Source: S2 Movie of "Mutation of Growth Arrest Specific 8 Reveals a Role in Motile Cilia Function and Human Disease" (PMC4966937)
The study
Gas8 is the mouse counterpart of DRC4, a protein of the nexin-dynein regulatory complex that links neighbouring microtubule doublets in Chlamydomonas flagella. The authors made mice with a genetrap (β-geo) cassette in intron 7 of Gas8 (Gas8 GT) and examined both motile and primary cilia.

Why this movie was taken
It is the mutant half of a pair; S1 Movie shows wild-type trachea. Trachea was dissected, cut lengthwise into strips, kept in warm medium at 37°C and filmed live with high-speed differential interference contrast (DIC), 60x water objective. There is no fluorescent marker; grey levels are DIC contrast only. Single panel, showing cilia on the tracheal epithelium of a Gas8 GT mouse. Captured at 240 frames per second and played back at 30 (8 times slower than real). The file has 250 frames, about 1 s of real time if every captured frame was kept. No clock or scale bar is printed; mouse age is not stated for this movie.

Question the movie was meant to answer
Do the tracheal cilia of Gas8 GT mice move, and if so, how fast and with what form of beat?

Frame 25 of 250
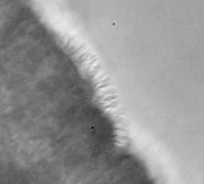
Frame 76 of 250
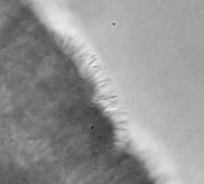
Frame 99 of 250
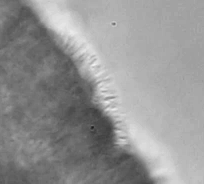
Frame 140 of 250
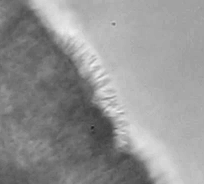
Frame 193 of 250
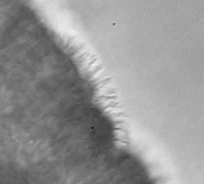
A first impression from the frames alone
Adjacent patches run near a 2:1 frequency ratio: about 12 Hz at the junction and 23-24 Hz in the blurred fringe. The notes record a return about every 20 frames at the junction and every 10 frames in the fringe below, both lasting through the film. The notes treat this as two beat rates, but a ratio so close to two allows other readings. (1) The cells may truly differ, with near-normal dynein cycling in one and slow cycling in the other. (2) The fast patch may be counted twice: a stiff, nearly symmetric rocking passes upright twice per cycle, so defocused brightness can pulse at double the mechanical rate, and both patches would beat near 12 Hz. (3) The slow cilia may be 1:2 locked to fast neighbours or be in a period-doubled state. The second reading would change the conclusion that some mutant cilia beat near the normal rate. The blurred fringe farther up, near 20 Hz, is open to the same doubling. The rates come from the notes; the interpretations are inference.

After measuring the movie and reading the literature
Mutant airway cilia show two beat rates
In one film of a Gas8-mutant mouse trachea, one patch of cilia rocks about 12-13 times a second while a separate blurred patch changes 22-25 times a second, and the tests argue against double counting of the fast patch and do not establish a 2:1 lock.

The deciding test, following single shafts in the blurred fringe, cannot be run on this file, so what follows is a judgement between readings.

Gas8-mutant tracheal cilia are reported as mostly still, with movers beating stiffly at a mean of 12.7 Hz against 17.0 in wild type. In this one film two rates are plainly present: 12-13 Hz in an in-focus patch and 22-25 Hz in a blurred fringe. The neat 2:1 is not. The median pixel ratio is 1.80, only 14% of pixel pairs lie at 1.9-2.1, and another pair of regions has 1.46. The bulge's own cilia separate the two patches, and the tissue shakes at 10.1 Hz.

Is the fast patch counted twice? Probably not. Substantial half-rate power is found in 3 of 20 fringe tiles, against 17 of 17 in the slow patch and 0 of 110 in wild type. A local half-rate peak occurs in 2 of 20 tiles, no more than chance, although that test is weak. Blurring the slow patch did not make it look fast, and a synthetic side-to-side rocker doubled at no more than 19% of positions. Rocking along the line of sight would work only if symmetric to within about 7% of its swing. The fringe also carries its own second harmonic at 43-50 Hz.

Some results go the other way. At least two slow-patch tiles are dominated by a rate a little over twice their slow peak, so local doubling does occur in this film. In a wider strip including the cell border, 6% of pixels had more half-rate than fast power, and mid-fringe half-rate power rose to 1.7 times neighbouring bands. Flow and tilt measures were unreliable.

Locking is not shown: one of six phase tests passed its uncorrected threshold, and a second of film cannot exclude weak coupling.

The simplest account is independent patches, probably separate cells, though cell borders are not visible and no cause was tested. Frequency patches are known in zebrafish nose, and stiff, fast beating is known with CCDC65 and CCDC39/40 defects. What remains new is an example in Gas8GT mouse trachea: 46 of 82 moving tiles above 19 Hz and 32 below 15, against 107 and 1 of 114 in wild type. This is one mutant field and one control field, and tiles are not independent cells. The published bars may hide such a spread; these files cannot show whether it is general.

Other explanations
(a) Frequency doubling in the fringe: about 14%.
- For: fringe blurred; local doubling seen elsewhere in the film; Fig 4J reports randomised orientation, so some cilia may rock along the line of sight.
- Against, side-to-side rocking: a synthetic 12 Hz rocker shows 24 Hz dominant at 3-19% of positions; blurring the slow patch (sigma 2-8 px) lowered its 24/12 Hz ratio from 0.27 to 0.11.
- Against, line-of-sight rocking: a model needs the mean tilt within about 7% of the swing amplitude of perfect symmetry to keep half-rate power at or below 8%, the pooled fringe value. Possible, not excluded.

(b) 2:1 locking or period doubling: about 4%. Five of six phase-locking values lie within surrogate 95% levels; one exceeds it (0.55 against 0.49), uncorrected for six tests. The ratio is broad. One second is too short to exclude weak locking.

(c) Vibration or codec as the source of 12.7 Hz: about 2%. Rigid shaking peaks mainly at 10.1 and 18.6 Hz in x; there is a weaker 11.8-12.0 Hz line. The 12.7 Hz signal is confined to one patch with varying phase.

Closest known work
- Nearest, PMC9940908 (opened): zebrafish nose, beat frequency heterogeneous in patches, cilia of one cell tending to share a rate. Same phenomenon. Left as new: only the example in Gas8GT mouse trachea.
- PMC4966937 (source, opened): same tissue, mutant mean 12.7 Hz; no patches.
- PMC3753302 (opened): CCDC65 (another N-DRC protein) loss, stiff short-stroke nasal cilia at 14.52 against 10.89 Hz. Same point that stiff N-DRC-defective cilia can be fast; different gene and species.
- PMC11274998 (opened passages): CCDC39/40 defects, with loss of axonemal GAS8, give stiff, rapid, flickery beating.
- PMC3607980 (opened): FFT beat-frequency tool; the search found no discussion of doubling.

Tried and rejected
- Optical-flow tilt tracking: dominated by 3-10 Hz drift, not usable as a stroke count.
- Structure-tensor tilt: fringe boxes peak at 22-25 Hz, but in WT the method found the 22-28 Hz beat in only 2 of 5 boxes, and in the slow patch it peaked at 4-10 Hz rather than 12.7, so it is not used as evidence.
- Keyframe artefact as the source of 10 Hz: the signal is within about 0.15 grey levels in background and large at the edge, and registration shows real motion.
- Flank antiphase test at 12 Hz: fringe power there is too near local background to read.

